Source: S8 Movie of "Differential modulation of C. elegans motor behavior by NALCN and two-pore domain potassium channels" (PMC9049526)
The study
K2P channels let potassium leak out of cells; the NALCN complex lets sodium and other cations in. The authors use worm mutants to ask how these channels affect body curvature and locomotion. They used CRISPR/Cas9 to make presumptive loss-of-function (lf) mutations in K2P (twk) genes reported to be expressed in neurons of the motor circuit.

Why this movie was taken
It is one of a set of movies of single twk mutants, with wild-type movies for comparison. It is captioned twk-48(lf), forward locomotion. One worm is seen on a surface marked by tracks; there is a single panel and no fluorescent marker. In the paper's assays, young adults on agar plates with a thin bacterial lawn were gently touched on the tail to trigger forward movement; whether a touch is given within this clip is not stated. The frames shown have no clock, scale bar or label; frame interval and scale are not given.

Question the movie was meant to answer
What are the body posture and forward locomotion of a worm lacking twk-48 function like?

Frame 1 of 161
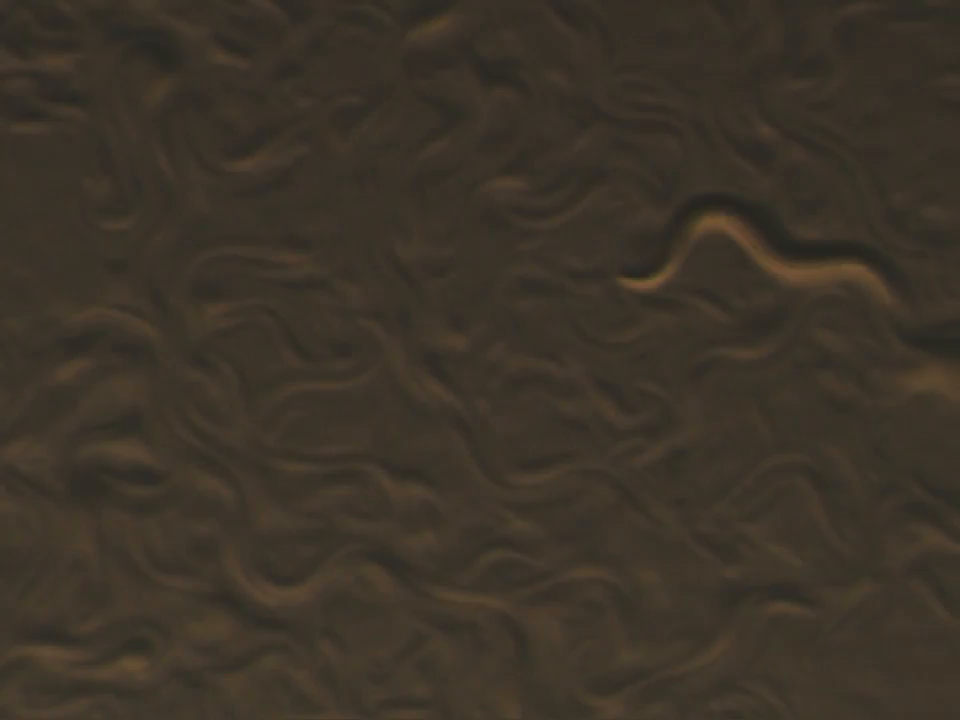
A single *C. elegans* lacking TWK-48 holds a crawling posture, its body wall muscles contracted alternately on the dorsal and ventral sides. The worm crawls on its side, so these dorsoventral bends lie in the plane of the agar. In worms generally, premotor interneurons including AVB promote forward movement by recruiting cholinergic B-type motor neurons, which excite muscle on one side, while GABAergic D-type neurons relax the opposite side. Stretch feedback helps pass each bend from head to tail, and the agar groove turns the wave into thrust.

K2P channels such as TWK-48 leak potassium outward and hold neurons near rest, opposing NALCN's depolarizing sodium leak. Losing one should make the cells that use it more excitable, perhaps deepening bends or changing speed, unless other K2P channels compensate. The movie asks which of these the animal shows.

At this moment the body carries several alternating bends, one tall and the others shallower, with no coil and no rigid straightening. Dorsoventral alternation therefore survives without TWK-48, although bend depth is uneven along the body. One still frame cannot show speed, travel direction or, reliably, which end is the head. The many curved grooves in the lawn record earlier crawling, not necessarily by this animal.

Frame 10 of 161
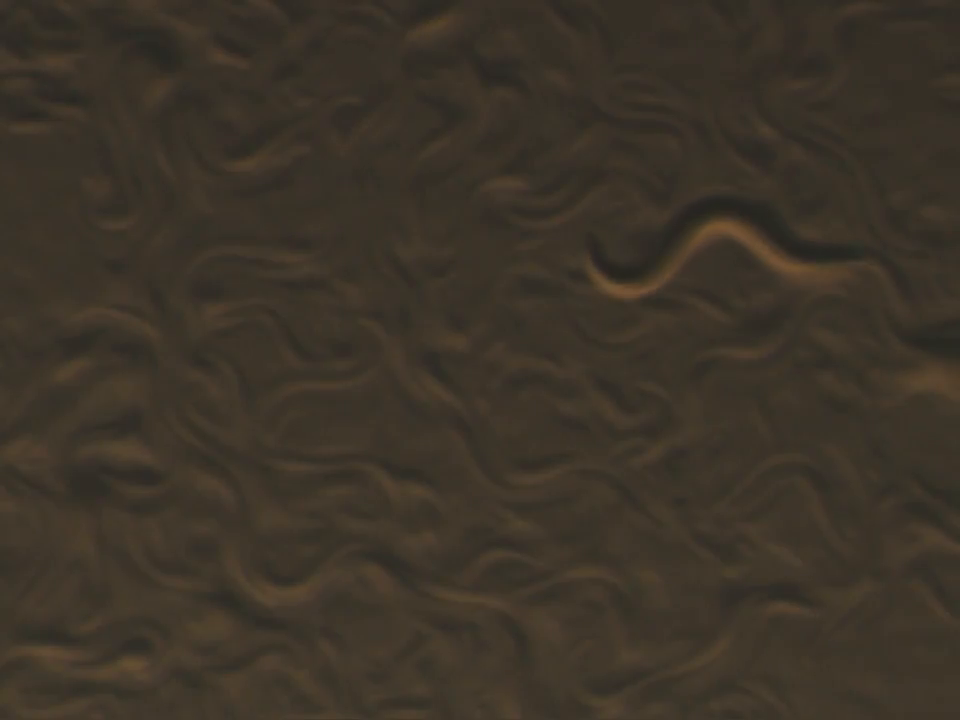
The *twk-48* mutant is crawling forward: it slides along its own path while its head builds a new bend. The end that was only slightly curved now leads, taken as the head because the clip is captioned forward, and it has swept round into a deep curve opposite to the tall bend behind it. The tail has drawn forward too, leaving a fresh groove, and the animal has advanced by roughly a seventh of its length.

The tall bend stays almost in place on the agar, slightly broader, while the body passes through it. Each bend is therefore moving tailward along the animal, with muscle contraction handed from segment to segment and little slip. In worms generally, head motor neurons start such bends and stretch-sensitive B-type neurons help pass them back. That relay evidently works without TWK-48. The deep head bend could reflect greater motor excitability or an ordinary steering swing; one half-cycle without wild type cannot decide.

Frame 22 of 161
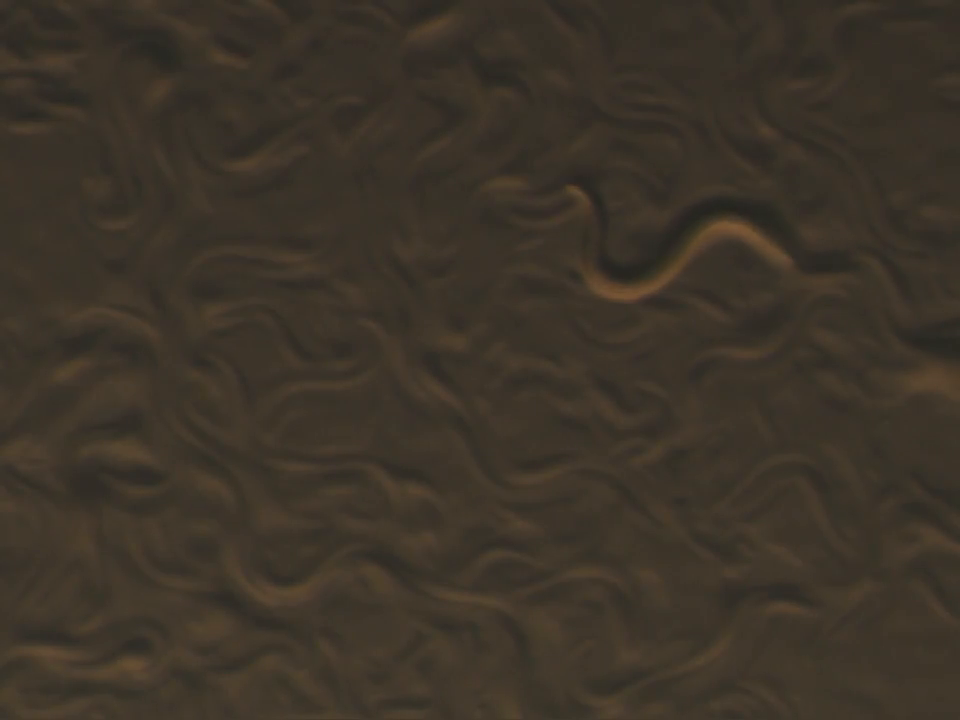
The mutant's head has ended one bend and begun the opposite one. The head first keeps extending along the deep curve it had started. About midway through the interval the tip turns outward to the other side, and this reversal then spreads back, so the nose end now makes a small hook. In worms generally, head motor neurons such as SMD and RMD drive these alternating swings, and proprioceptive feedback helps end each one. The earlier deep head bend was therefore not a locked contraction: this head circuit can still switch sides without TWK-48.

The former head bend now lies in the anterior body, fixed on the agar, with a steep limb running up to the head. The tail has drawn into the path behind, leaving an empty groove, so the whole body slid nearly a fifth of its length with little slip. Because that limb runs almost across the line of travel, much of this slide moved the head sideways. Deep bends like this could reduce net progress, but whether this one exceeds wild type is still undecided.

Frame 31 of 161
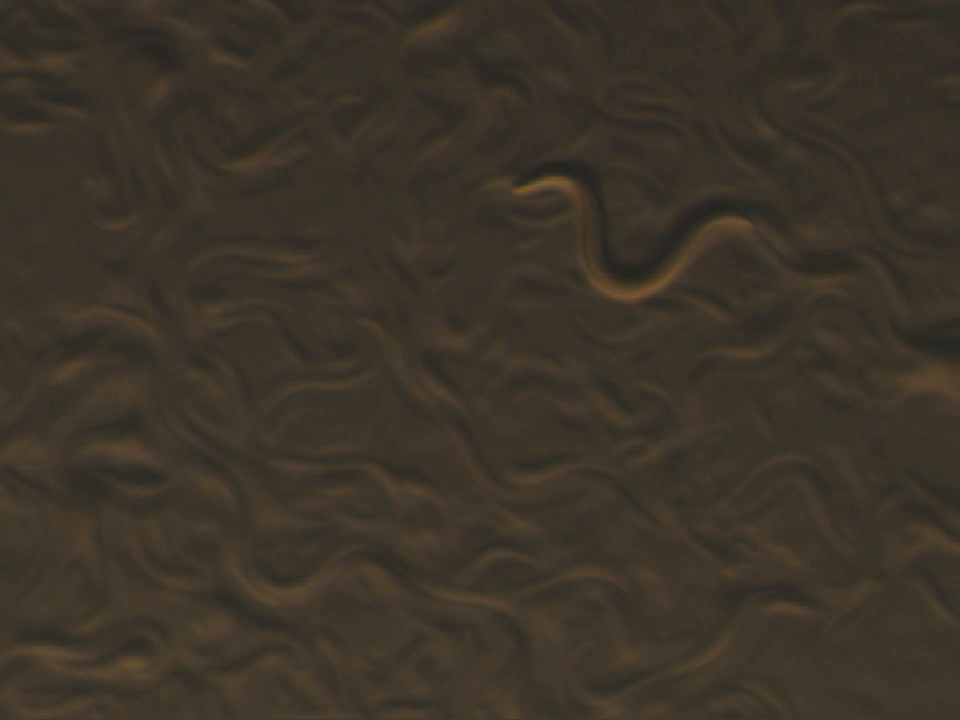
The mutant has turned its brief nose hook into a full head bend, opposite to the deep bend now at mid-body. The head first reaches a little farther outward, then curves over toward the line of travel and finally dips. Head muscles are therefore contracting on the other side, so the switch held and was not just a flick of the nose. The slide that had mostly carried the head sideways now yields forward progress.

The mid-body bend and the tall bend stay fixed on the agar while the tail draws up to the tall bend's crest, emptying the groove behind. The tall bend is thus leaving at the tail as a same-sided bend forms at the head, so the body holds about one full wave. Coupling from head to tail evidently persists without TWK-48. The newer bends look deeper than the one leaving, perhaps because of greater excitability, but in worms generally anterior bends are often larger, and steering could also contribute.

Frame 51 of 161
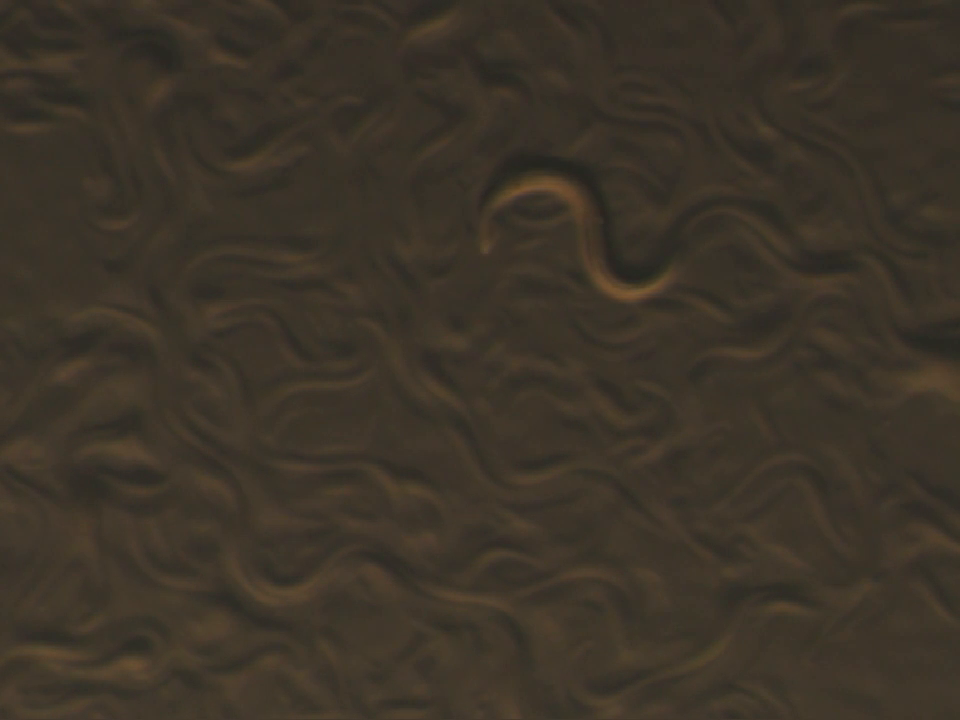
The mutant drives its head bend on to full depth, but in two steps. The head first extends almost straight along the line of travel, and the nose briefly bends the other way, straightens again, then curls over until it points across that line. The brief counter-bend lasts only a few frames and never spreads back into the neck. It may be an exploratory nose movement laid over the slower locomotor swing, or a switch to the opposite muscles that began and was not sustained.

The tail meanwhile leaves the tall bend completely, emptying its groove, and slides into the next bend, which still sits fixed on the agar. The body has moved roughly a quarter of its length, so thrust continues without visible slip.

The animal is now a compact S. The new front bend already turns the body through about 175 degrees, against about 135 for the opposite bend behind it. Both sides therefore bend deeply, which fits strong activation of dorsal and ventral muscles, but the extra depth on one side leaves a steering turn open. Whether loss of TWK-48's potassium leak causes this depth still needs the wild-type comparison.

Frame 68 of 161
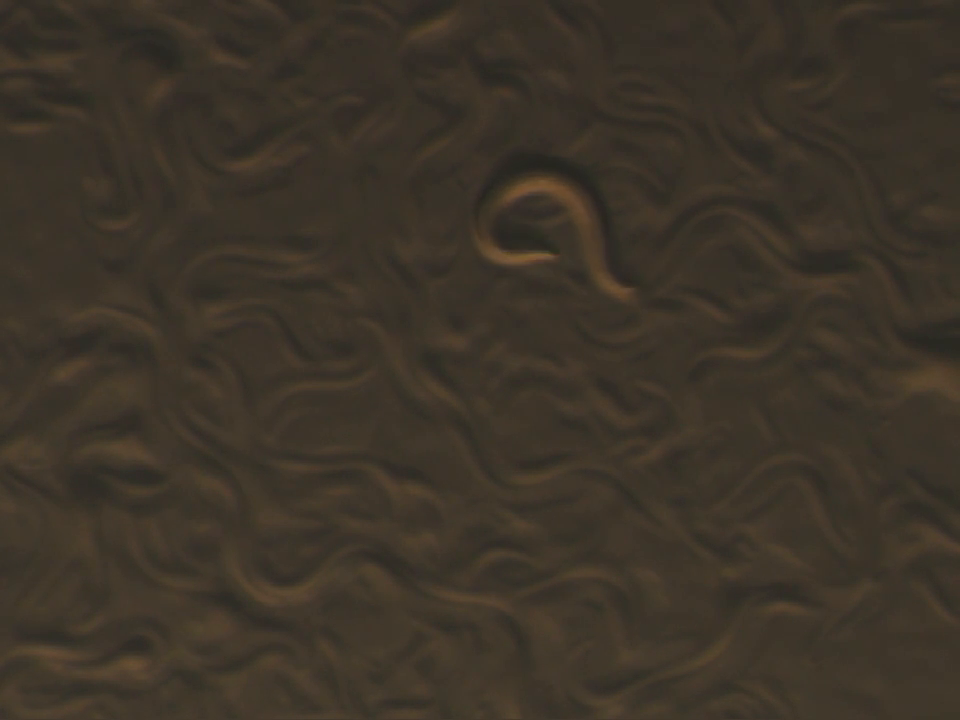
The mutant prolongs contraction on one side of its head and anterior body, turning an ordinary swing into a steep turn. The head first extends across the line of travel, then curls inward until it points back toward its own mid-body, nearly closing a loop without touching. The bend now turns the body through about 270 degrees. This same-sided contraction has lasted some 50 frames since the nose first switched sides, so the next full switch is delayed. At the end the nose segment is fairly straight, perhaps because its contraction is easing.

The tail has almost left the older, opposite bend, and the body slid about a fifth of its length along its path. Thrust therefore continues, but the head's progress is now backward.

The growing imbalance between the two bends strengthens the steering possibility. The posture resembles an omega turn. That turn follows a reversal in the wild-type escape response, and none is seen here, but foraging worms also make deep turns built from a back-and-forth head swing followed by a one-sided curvature pulse laid over the body wave (PMC5030097). The earlier brief nose counter-bend followed by this deep curl looks similar. Losing TWK-48's potassium leak could prolong head motor activity, but a normal turn is equally possible.

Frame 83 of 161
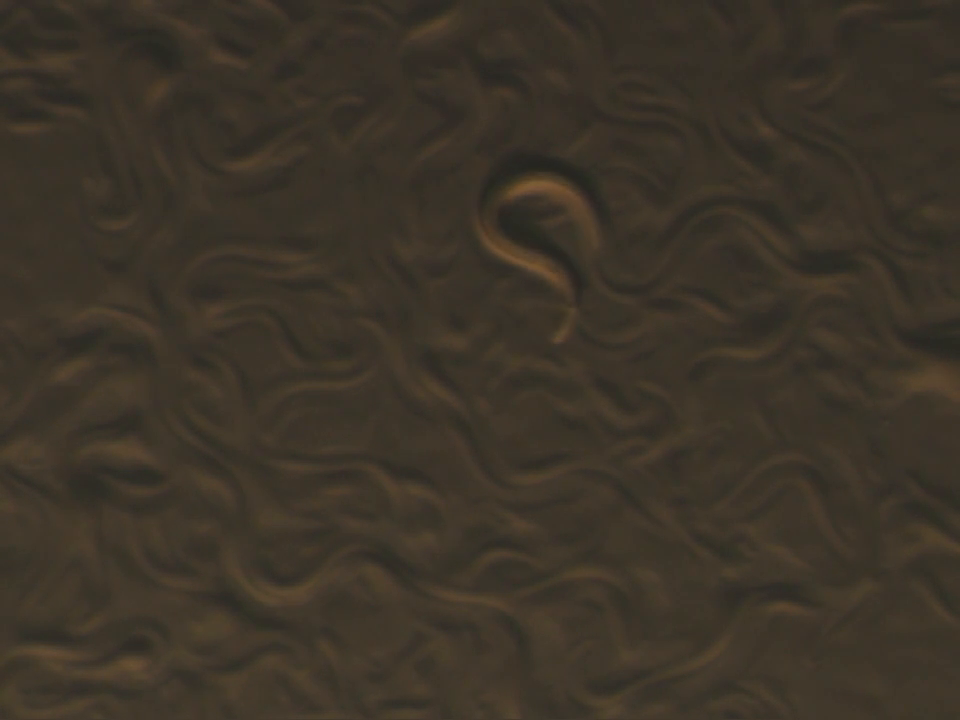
The mutant ends the prolonged contraction by switching its head muscles to the other side, opening the near-loop from the front. Its nose turns outward first, the head then slides forward past the tail without visible contact, and late in the interval the nose end hooks the opposite way. This supports the idea that contraction was easing in the straightened nose. The head oscillator was therefore delayed, not locked, without TWK-48.

The big bend stays fixed on the agar and now occupies mid-body to tail, while the tail slips out of the older bend's groove. The body slides roughly a fifth of its length, so the bend passes tailward even at this steep curvature.

The head no longer points backward but curves toward the original direction of travel. This weakens the omega-turn reading and fits an exaggerated locomotor swing better, although a steering turn remains possible. Greater motor excitability could deepen such swings, but this clip alone cannot assign the cause.

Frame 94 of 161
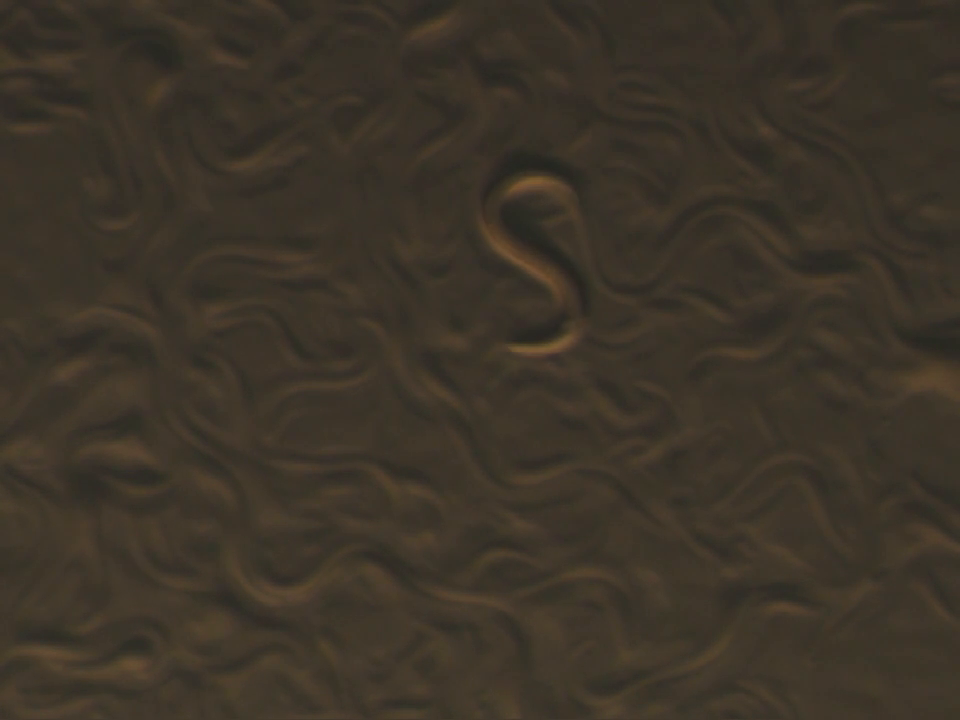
The mutant turns its nose hook into a full head bend, so the delayed switch to the opposite muscles has held. The head first reaches outward while curling, then the curl deepens until the nose points along the original line of travel rather than across it. Head and anterior body are again on opposite phases, which further favours an exaggerated swing over a lasting turn, although one more half-cycle would test this better.

The large bend stays fixed on the agar and now occupies the rear body, while the tail withdraws along its limb and leaves an empty groove. The animal slides roughly a sixth of its length, so posterior muscles still receive the wave in sequence without TWK-48. It is again a compact S, as it was before the near-loop. Repeated deep bends on both sides fit increased drive to dorsal and ventral muscles, but whether the missing potassium leak causes this still needs wild type.

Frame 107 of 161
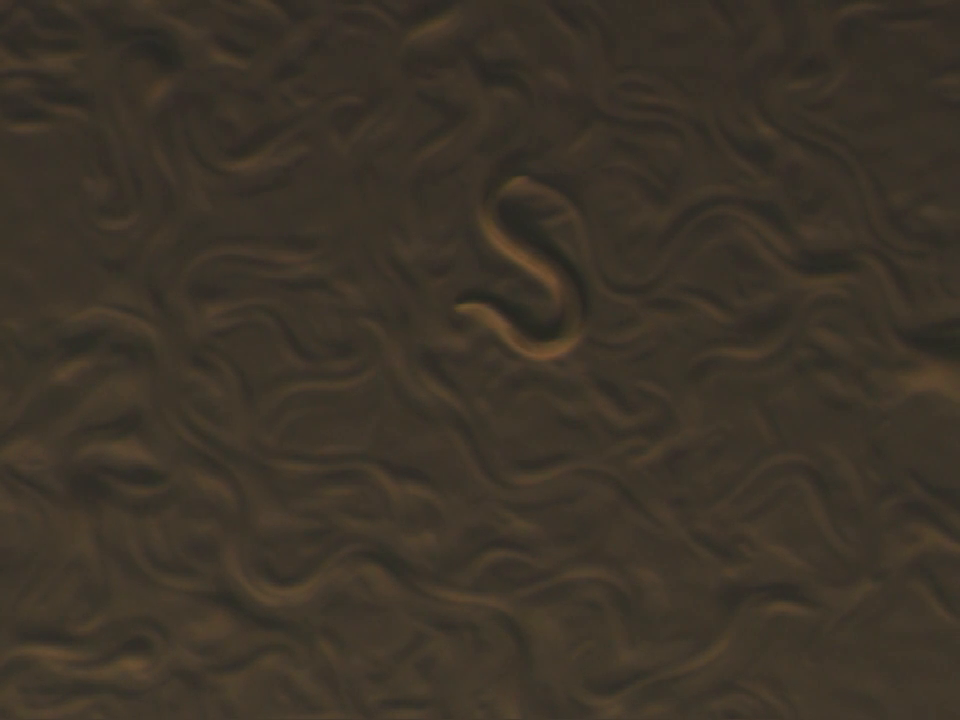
The mutant completes this head swing and begins the next, again alternating sides. Muscles of the head and anterior body first deepen the bend until the nose points steeply back across the line of travel. The nose then flips outward and the head extends along the original line of travel. This is the further half-cycle that was needed, and it favours an exaggerated swing over a lasting turn.

Timed from one nose reversal to the next, this swing lasted about 33 frames, against about 54 for the near-loop. The head oscillator can therefore cycle faster than the near-loop suggested, so the earlier delay was not a fixed property of the mutant. It may have been a brief exploratory or steering input, or variable motor excitability.

Behind the head, the body follows its groove, and the tail slides around the older bend almost to its crest, about a sixth of a body length. The bends stay fixed on the agar, so posterior muscles still relay the wave. Bending remains deep on both sides, the newest bend turning the body through about 190 degrees, but wild type is needed to call it excessive.

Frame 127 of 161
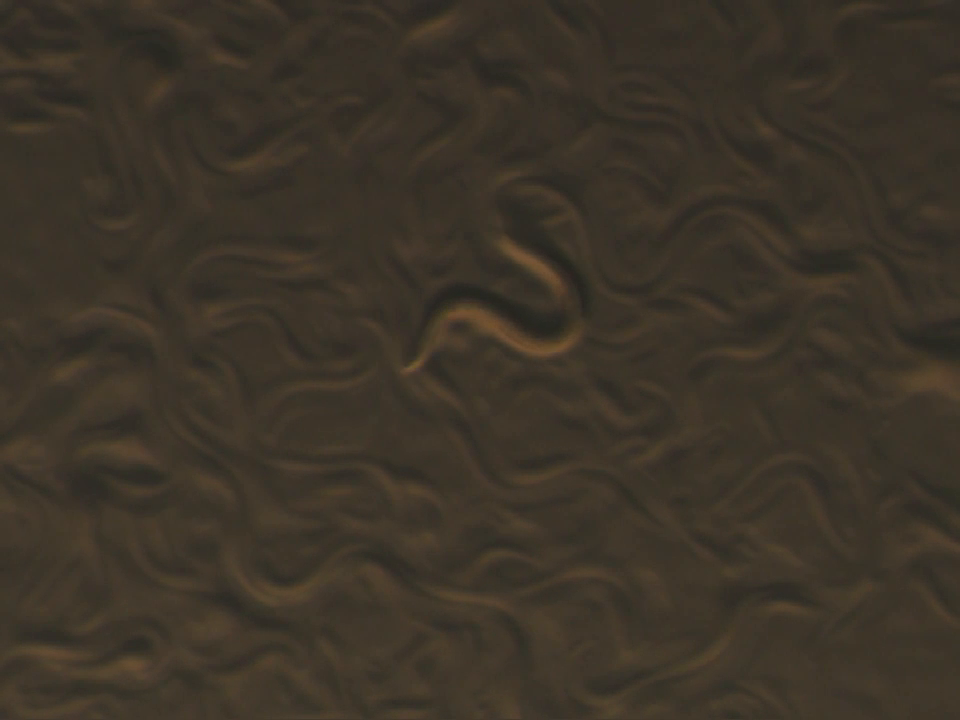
The mutant now makes an ordinary, shallower head swing and is already starting to end it. Head muscles contract opposite to the deep bend behind, first tipping the extended head over, then curling it to roughly a right angle. Only at the end does the nose tip turn outward again, probably the start of the next switch, though it could be a brief exploratory flick.

This swing is on the same side as the near-loop, yet it lasted only about 20 frames and stayed far shallower. That argues against a fixed excess of drive on that side and favours a transient steering input or variable motor excitability. It also qualifies my earlier view: bending without TWK-48 is not uniformly deep.

The tail leaves the near-loop's groove while the deep bend stays fixed on the agar at mid-body. The body slides about a quarter of its length, close to the earlier pace, so wave relay and thrust hold while amplitude changes from cycle to cycle.

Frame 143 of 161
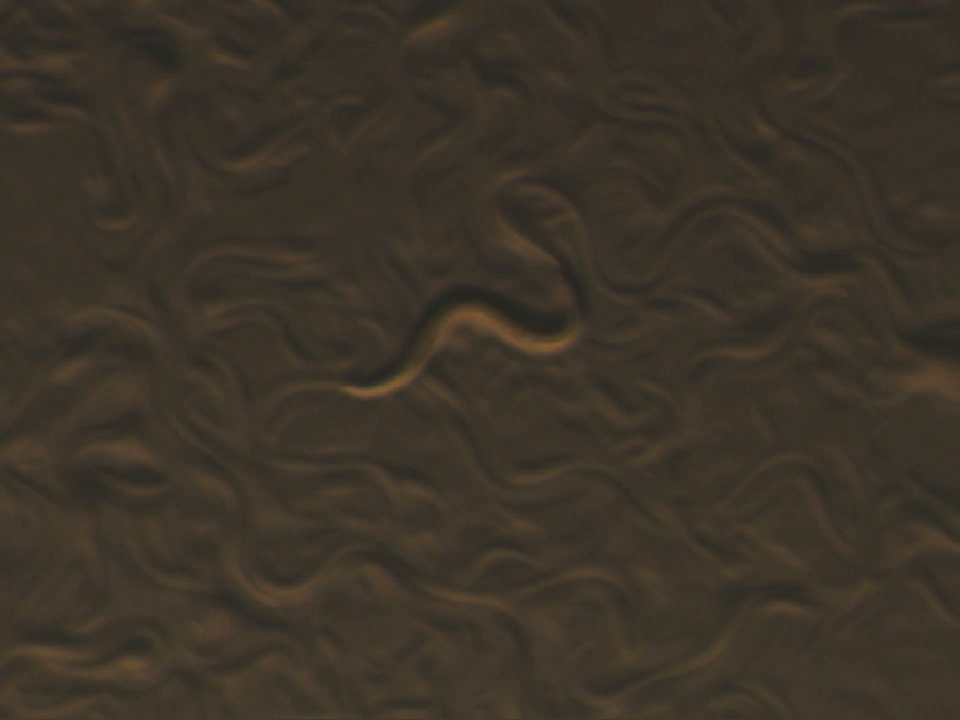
The mutant completes its switch to the opposite head muscles, but in steps. The head first extends obliquely, its nose tips outward about midway, straightens again, and only at the end bends into a clear opposite curve. The outward nose tip in my last note was therefore more likely a brief exploratory movement than the switch itself. In worms generally, fast nose movements can ride on the slower locomotor swing, and both still operate here without TWK-48. The nose also meets an old groove running the same way, which may help guide the final curve.

The previous shallow swing now forms an open anterior bend that has not deepened as it passes back, so the variation in depth probably starts at the head. The tail slides down the limb of the deep bend, which stays fixed on the agar, and the body advances roughly a fifth of its length, close to the earlier pace. With shallower bends ahead, more of this slide becomes forward progress, and the posture is less compact.

